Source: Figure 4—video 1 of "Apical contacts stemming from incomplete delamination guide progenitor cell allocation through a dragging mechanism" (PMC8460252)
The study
The authors image and mechanically disturb zebrafish embryos during epiboly to ask what guides dorsal forerunner cells (DFCs), the precursors of the laterality organ, towards the vegetal pole. DFCs lie beneath the enveloping layer (EVL), a surface epithelium whose margin is tied to the yolk syncytial layer (YSL).

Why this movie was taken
It is a local perturbation. A UV laser was pulsed on a rectangle of YSL actomyosin cortex close to the EVL margin; neighbouring intact regions serve as internal control. Tg(actb1:myl12.1-GFP) embryo, early shield stage (5.8 hpf); GFP-tagged myosin light chain (white) shows actomyosin; nuclei look dark. Confocal sections of one embryo: left, EVL plane, with yellow arrowheads on apical attachments (contacts of DFCs with EVL/YSL); right, deeper plane with DFC bodies. Dorsal view, animal up. Every 5.45 s for 15 min. A red arrow relates to the ablation; the caption puts ablation at 0, but the related plot puts it just before minute 2. Scale bar 20 µm.

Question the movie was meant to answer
How do the EVL margin, apical attachments and DFC bodies behave after local YSL ablation, near the ablated zone and lateral to it?

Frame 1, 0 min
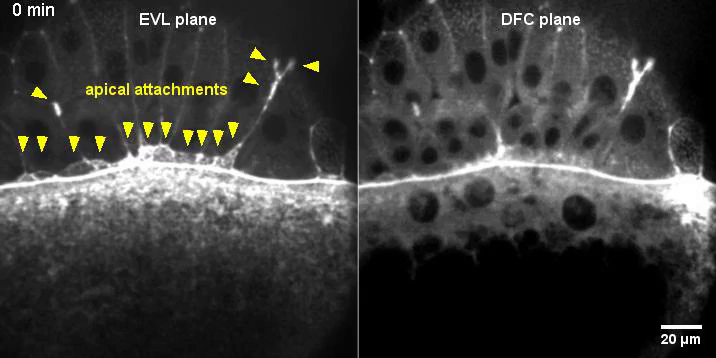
The embryo is in epiboly, spreading its EVL over the yolk. At the leading edge, EVL cells are joined to the YSL, whose actomyosin cortex, as other work shows, generates tension and retrograde flow that help pull the margin vegetally. DFCs lie beneath the EVL, and their constricted, myosin-rich apices remain attached to the EVL and YSL. These attachments could let the spreading EVL tow the DFCs. Cutting the YSL cortex locally asks whether weakening the margin's pull also stalls or reverses attachments and DFC bodies nearby, while lateral ones continue.

The machinery still looks intact. Myosin forms an unbroken line along the EVL–YSL boundary and a YSL meshwork that is densest beside it and thins vegetally, with no ablation gap yet. The margin bows gently toward the animal pole where many attachments cluster, perhaps because they resist its advance, though one frame cannot measure force. Most attachments sit at or just behind the margin. A few lie farther animalward, including a forked group connected to the margin by a straight, myosin-rich strand, probably under tension. In the deeper plane, small, closely packed nuclei mark probable DFC bodies just behind the margin, while large nuclei on its vegetal side are probably yolk syncytial nuclei.

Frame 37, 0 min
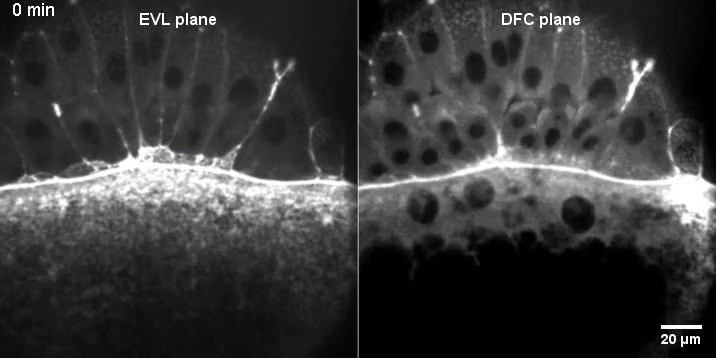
The system is still in its pre-ablation baseline, and slow epiboly is just detectable: the margin creeps vegetally by about half a micrometre, both above the attachment cluster and laterally, while the YSL cortex stays continuous. That is roughly 1.5 µm per minute, with little difference along the margin, so no part of it is clearly held back before the cut. The attachments and DFC bodies keep their arrangement.

The unobstructed view does clarify how the attachments fit into the epithelium. Just behind the margin, myosin outlines a row of tiny, irregular apical domains, much smaller than the neighbouring EVL cells' surfaces. Long EVL junctions fan inward and end on this cluster, so the DFC apices appear to be built into the EVL junctional network and in contact with the YSL boundary. Actomyosin constriction of these apices probably gathers the adjoining EVL borders toward them. This arrangement would let margin movement reach the DFCs through junctions, but only a response to cutting the cortex can test that.

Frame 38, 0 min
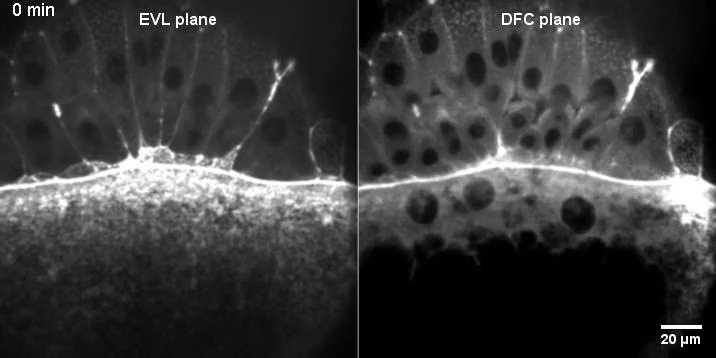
The system holds steady: the margin, the attachments and the deep nuclei keep their positions, and the YSL cortex shows no gap. Over these few seconds, any epibolic advance is too small to see, so this remains the uncut baseline.

The deeper plane adds a clue to how surface and DFC bodies are linked. A short, myosin-rich stalk rises from the margin into the DFC layer, beneath one end of the attachment cluster seen in the EVL plane. It is probably the neck of one or more constricted apices, continuing inward toward the cell bodies. Several nearby DFC nuclei are elongated and tilted toward the margin, as expected if the bodies are drawn out toward their apical anchors, although crowding could also shape them. Dark clefts at the animalward side of the group are probably fluid-filled spaces between loosely packed deep cells. If so, the bodies may be held more firmly at their apices than at their rear.

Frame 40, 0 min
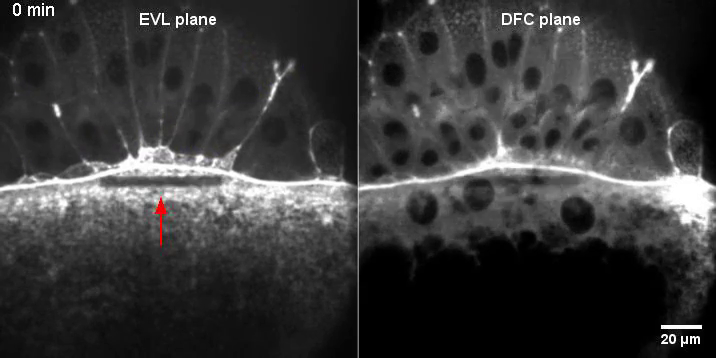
The YSL has just lost its actomyosin over a narrow strip, about 60 µm long, directly vegetal to the attachment cluster. Myosin light chain signal drops abruptly there, while a thin band of cortex and the myosin line at the EVL–YSL boundary survive. The laser has therefore spared the margin itself and interrupted the cortex that probably pulls on it. Cortex on both sides of the strip remains, leaving the lateral margin as the internal control.

Nothing has visibly recoiled yet: the strip keeps straight edges, and the margin, attachments and DFC nuclei hold their places. This is probably too early for a response, since the tissue's viscosity and the surviving lateral cortex would slow any retreat. Loss of signal alone could also be bleaching of the GFP, so a real cut should show itself if the gap widens and the margin retreats animalward. A weaker shadow in the deeper plane suggests the damage is mainly superficial.

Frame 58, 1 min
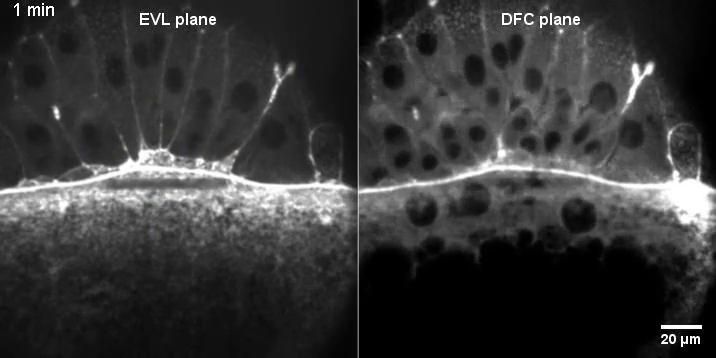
The YSL cortex is partly refilling with myosin and being hit again, yet the tissue has not recoiled. Myosin signal in the strip recovers to an intermediate level, drops sharply once more, probably from a second laser pulse, and is rising again now. The returning signal is mostly diffuse, which would fit unbleached myosin diffusing in from the YSL cytoplasm. It does not show that a load-bearing network has reassembled. The fast refill suggests that bleaching contributed to the first loss.

The strip has hardly widened, and the margin has not retreated animalward. Instead, the lateral margin, the attachments and many DFC nuclei sit about 1–2 µm farther vegetally. That is close to the pre-ablation pace of about 1.5 µm per minute, so it is probably epiboly simply continuing; the segment above the cut is at most slightly slower than the flanks, too little to call a local response. The surviving margin and lateral cortex may still carry the load. In the deeper plane, narrow clefts between cells become clearer, probably from cell rearrangement or a small focus change.

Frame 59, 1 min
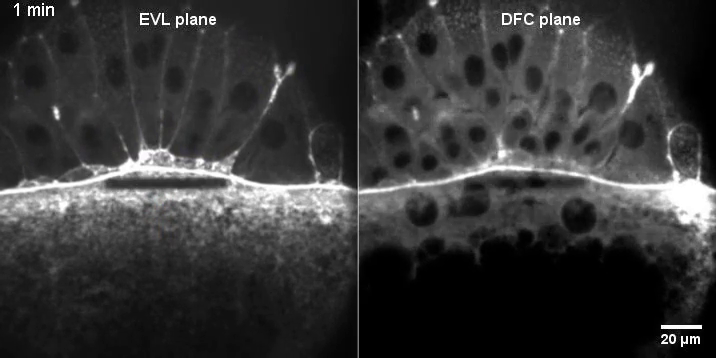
The YSL cortex has been hit again: myosin in the same strip, which had refilled to a mid-level haze, drops back to near-background, with sharp, straight edges. An abrupt loss confined to one rectangle fits a further laser pulse better than myosin leaving by itself. The refilled signal had lacked the granular meshwork of the neighbouring cortex, so it was probably soluble myosin from the YSL cytoplasm, and repeated pulses would keep a contractile network from reassembling. A fainter dark band beneath the strip in the deeper plane also sharpens, so depletion or bleaching reaches some cytoplasm below the cortex.

The mechanical response is still missing. The strip has not widened, and the margin, attachments and DFC nuclei hold their positions both beside the strip and laterally. Either the cortex is not fully severed or the thin band left along the margin and the lateral cortex still carry the load; this interval cannot tell which.

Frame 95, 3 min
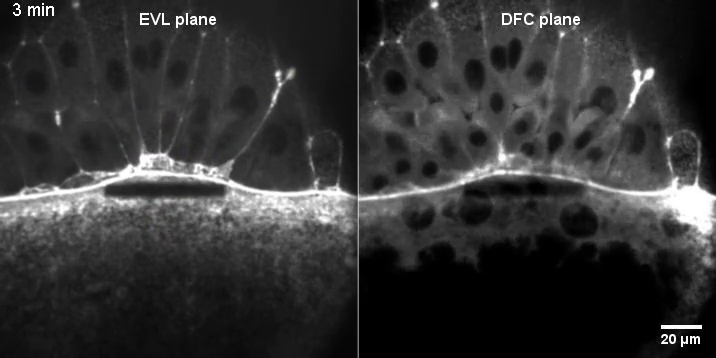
The YSL cortex is being kept open by repeated ablation, and the first hint of a local brake on epiboly appears. Myosin signal in the strip dims and partly recovers more than once, ending near background, so a lasting cortical network has probably not rebuilt there. The gap is slightly deeper along its vegetal edge, but its straight sides and renewed darkening fit further laser exposure better than elastic recoil.

Meanwhile the margin, attachments and most DFC nuclei move about 2–3 µm vegetally. Many EVL nuclei shift too, so epiboly and whole-embryo drift both remain possible. The margin above the strip seems to advance slightly less than the lateral margin, deepening its bow, and some DFC nuclei beneath lag similarly behind lateral ones. That would fit a weakened pull reaching the DFCs through their attachments, but the difference is only a micrometre or so. Nothing has yet reversed, perhaps because neighbouring cortex still pulls the margin along.

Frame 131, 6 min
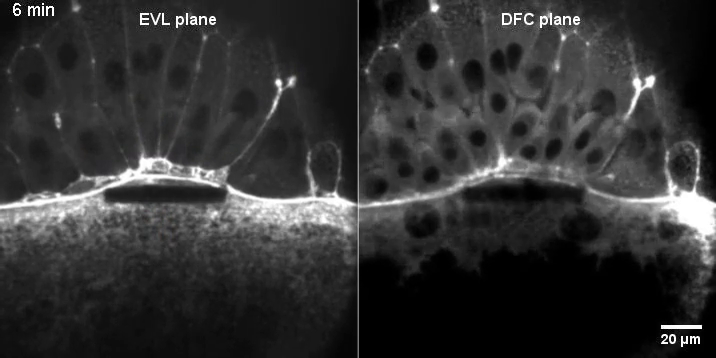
The braking hinted at earlier is now clearer: epiboly slows above the cut cortex while the lateral margin keeps going. On both flanks the EVL margin advances about 3.5 µm, its earlier pace; above the strip, margin and attachments gain only about 2 µm or less. The bow steepens and a kink forms where intact cortex resumes. Drift should move all regions alike, so this difference points to a local loss of vegetal pull.

DFC bodies show a similar pattern. Nuclei deep to the main attachment cluster move about a micrometre on average, while several toward the flanks move about 2–3 µm vegetally. This fits towing through the apices, though the nuclei also shift individually.

The strip stays near background because pulses recur every half minute or so, each refilling less than the last; local labelled myosin is probably being used up or bleached. Its vegetal edge moves outward partly in abrupt steps at these pulses, so the cut itself is being extended, and free recoil need not explain it. Nothing has reversed, so neighbouring margin and cortex probably still drag the weakened segment along.

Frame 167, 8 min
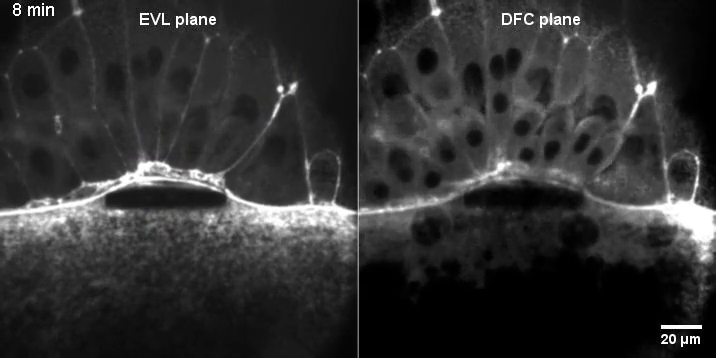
The intact cortex keeps driving epiboly on the flanks while the cut segment is held back, so the EVL margin becomes more strongly arched. The lateral margin advances roughly 3–4 µm on both sides, still about 1.6 µm per minute, whereas the margin and attachments above the strip gain only about 1–2 µm. The sharper bend beside the strip probably marks where lateral pull meets the weakened segment.

DFC bodies respond unevenly. Several nuclei behind the main attachment cluster barely move, while those behind the lateral margin generally move about 2 µm vegetally. This supports transmission through apical anchors, but other nuclei near the cluster also advance slightly, so crowding or individual migration must contribute.

The strip stays dark and deepens because its vegetal edge moves farther than the margin above. Most of that movement comes in abrupt steps as renewed laser pulses darken the strip, so repeated cutting explains it better than cortex springing away. The margin still slows rather than reverses, so neighbouring tissue probably continues to carry it.

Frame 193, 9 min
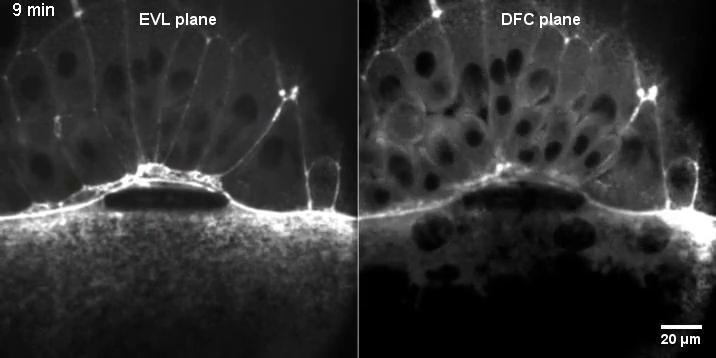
The system keeps responding to the cut in the same way: intact YSL cortex carries the flanks vegetally while the segment above the ablation lags, now at its strongest. The lateral margin gains about 2.5 µm, whereas the margin and attachments above the strip gain less than 1 µm, roughly a third of the flank's pace, so the arch deepens. Nothing has reversed, which again fits lost local pull being partly replaced by neighbouring tissue.

DFC nuclei behind the cluster mostly creep by a micrometre or less, while several toward the flanks advance 1–2.5 µm. The yolk syncytial nuclei also move vegetally, so flow in the deeper YSL cytoplasm probably continues beneath the cut. Further pulses keep the cortical gap dark; after the last of them the deeper shadow lightens slightly, probably as cytoplasmic myosin diffuses back.

Toward one flank, a deep cell becomes distinctly round, with an even outline and no dark nucleus. It may be rounding for mitosis, although a focus shift is possible and its identity is uncertain.

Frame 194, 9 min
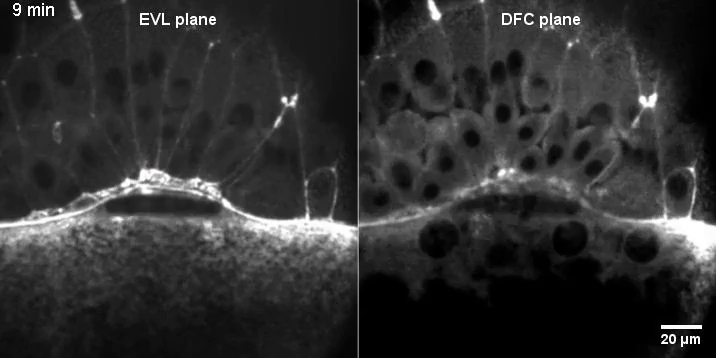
The cut YSL cortex has begun to mend, and more time has probably passed than the clock shows. From one image to the next every structure shifts, the focus changes, and the YSL myosin texture is rearranged about as much as it usually is in two to three minutes, so recording apparently paused, probably without laser exposure. The lateral margin lies about 4 µm farther vegetally and the attachment cluster about 3 µm. Distant EVL nuclei and junctions also moved about 2–3.5 µm, so part of this is a shift of the whole embryo. The arch deepens by only about half a micrometre. The central margin may have regained some pull during the pause, but the shift and refocus prevent a firm comparison.

The gap becomes slightly shorter, about 58 instead of 61 µm, and shallower; it is less dark, and myosin forms a faint band along its vegetal edge. Surrounding cortex may have flowed in or rebuilt at the border, over minutes rather than seconds, which argues against continued free retreat.

Several DFC nuclei move with the shared shift, while others barely do, so this interval tests towing poorly. The rounded deep cell still lacks a dark nucleus, keeping mitosis plausible.

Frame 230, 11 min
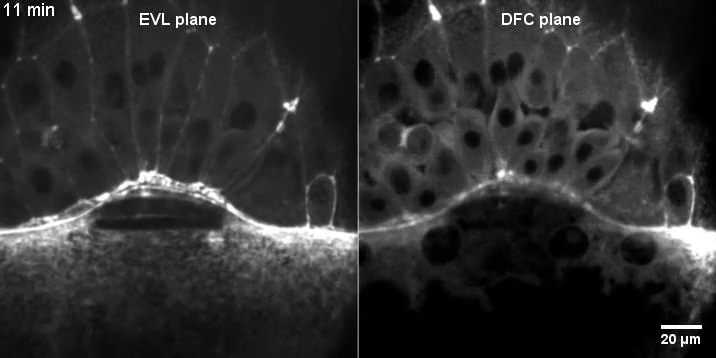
Intact cortex keeps drawing the flanks vegetally while the cut segment lags. The lateral margin advances about 4 µm, against only 1–2 µm for the attachments above the gap, so the arch steepens. Distant EVL nuclei move about 1 µm or less, so drift explains little this time.

The YSL's apparent closure is undone abruptly: the gap becomes longer and deeper at once, with straight edges, as expected from renewed laser exposure. The faint myosin band from its former vegetal border persists as a thin, fading line inside the enlarged gap, probably a remnant of cortex that had begun reassembling.

DFC nuclei behind the cluster generally advance 0–3 µm, and those toward the flanks often about 3 µm. The overlap suggests that crowding or individual movement adds to apical towing.

The rounded deep cell divides, confirming mitosis: it splits into two rounded daughters with myosin concentrated between them, consistent with a contracting cytokinetic ring. Its identity remains uncertain.

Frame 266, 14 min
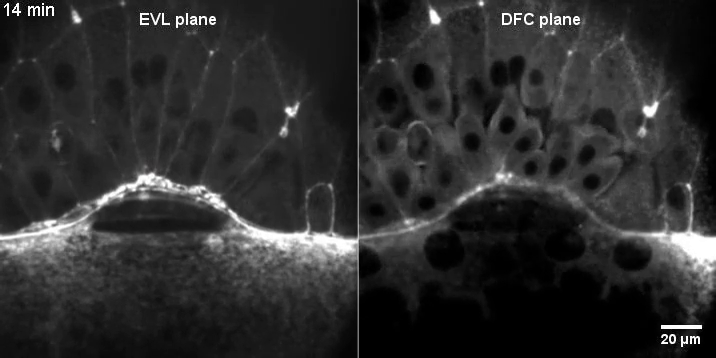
The cut segment still holds back the EVL margin, but more mildly: the flanks advance about 2–3 µm and the attachments above the gap about 1–1.5 µm. Several EVL nuclei and junctions move 1–2 µm too, so part of this is shared epiboly or drift, and the arch deepens by only about a micrometre. The gap stays dark with nearly constant depth, but the YSL is not idle: myosin refills slightly and is knocked back at each of a few further pulses, now spaced farther apart. Repeated cutting, rather than a failure to repair, probably keeps the cortex from rebuilding.

DFC bodies no longer simply match their anchors. One nucleus well behind the main cluster moves about 4 µm vegetally, closing on the slower attachments, while others nearest the margin move about 1 µm. Towing by this margin alone would not close that distance, so shortening necks, squeezing by neighbours or individual migration probably contribute.

The divided cell is completing cytokinesis. Myosin between the daughters fades to a faint contact, as expected when the ring finishes constricting and disassembles, and darker interiors suggest nuclei are reforming.

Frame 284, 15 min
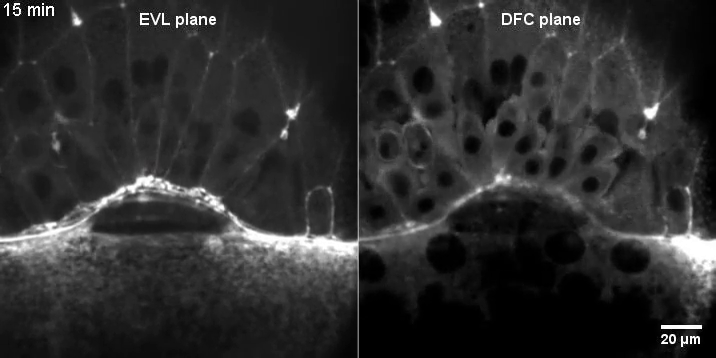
The central lag narrows but does not vanish: over this shorter interval of about a minute the flanks advance about 1.5 µm and the segment above the cut about 1 µm, so the arch still deepens very slightly and does not relax. The flanks move only a little slower than before, while the centre has regained pace. No fresh laser pulse is seen, yet the gap stays depleted of myosin and refills hardly at all. The intact cortex is probably carrying the weakened segment along, although distant junctions shift slightly too and so small a difference may be uncertain.

DFC bodies mostly move a micrometre or less; a central one gains about 1.5 µm. Its tapered rear, which pointed animalward, becomes blunter and ragged, suggesting retraction or blebbing, unless the focus shifted.

The rounded pair remains side by side, and one cell gains a clear myosin-rich rim around a dark interior, as expected of a cortex not yet relaxed after mitosis.

Over the movie, cutting the YSL slowed the margin and attachments locally, and nearby DFC bodies less uniformly. This supports apical coupling, but not towing as the sole driver.

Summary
The YSL's actomyosin cortex appears to help pull the EVL margin vegetally, and DFCs follow partly through myosin-rich apical attachments. Before ablation (0 min), the cortex was continuous, the margin only gently arched, and epiboly advanced at about 1.5 µm per minute both centrally and laterally. Still within displayed minute 0, myosin vanished from a roughly 60 µm strip vegetal to the attachment cluster, while the EVL–YSL boundary line survived. Nothing recoiled. Diffuse myosin partly refilled the strip, and renewed pulses, apparently every half minute or so, knocked it back and extended the cut through about 9 min. From 3–9 min the margin above the cut lagged while the flanks kept advancing, steepening the arch; by 8–9 min the centre moved at about 0.6 µm per minute against 1.7 laterally. At 9 min recording probably paused for a few minutes not counted by the clock: the tissue jumped vegetally, partly by drift, and myosin edged a shrinking gap. Re-ablation then enlarged the gap and the lag continued, narrowing to about 1.0 against 1.3 µm per minute by 15 min, after the last visible pulse near 13 min. Overall, drift included, the lateral margin moved roughly 26–28 µm and the central margin about 12–16 µm. The cut segment slowed but never clearly reversed, probably because neighbouring tissue carried it.

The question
The movie answers partly. Near the ablation, the EVL margin and its attachments slow; laterally, both keep advancing. Comparing 0, 6, 9 and 15 min shows this clearly, because drift alone cannot deepen the arch, which grows from about 16 to 25 µm. DFC bodies follow a similar but looser pattern: most trackable nuclei beneath the cut move about 7–16 µm over the movie, against about 21–23 µm for several toward the flanks. This supports traction through apical contacts. In the paper's companion line-cut movie, attachments separate from the margin and retreat animalward within seconds, so such links can bear tension; here neighbouring tissue stayed connected. However, some bodies close on their slower attachments, so towing is probably not the only influence. Repeated exposure, the probable pause, drift, focus changes and a single embryo limit the conclusion, and attachments were not cut independently of the margin.

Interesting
1. The forked attachment stays coupled while remodelling. It advances about 22 µm, nearly as far as the lateral margin, and the bright, myosin-rich part of its strand condenses into a compact spot by 15 min. Its apices may actively contract as well as being pulled. Movement is clear, cause uncertain. Cutting the strand and measuring recoil would test its tension.

2. Probable yolk syncytial nuclei draw together beneath the cut: two neighbours go from about 75 µm apart at 6 min to about 58 µm at 15 min. This could be normal dorsal convergence or flow toward the wound. I am moderately sure of the movement, assuming the same nuclei were followed through focus changes. Nuclear labelling in 3D, with and without ablation, would distinguish these.

3. A deep cell rounds at 8–9 min and divides by 11 min beside the DFCs. Division is very likely; DFC identity is not, although DFCs do proliferate during epiboly [PMC6716676]. If it is a DFC, mitosis might alter its attachment. A *sox17* reporter with apical and nuclear markers would test this.

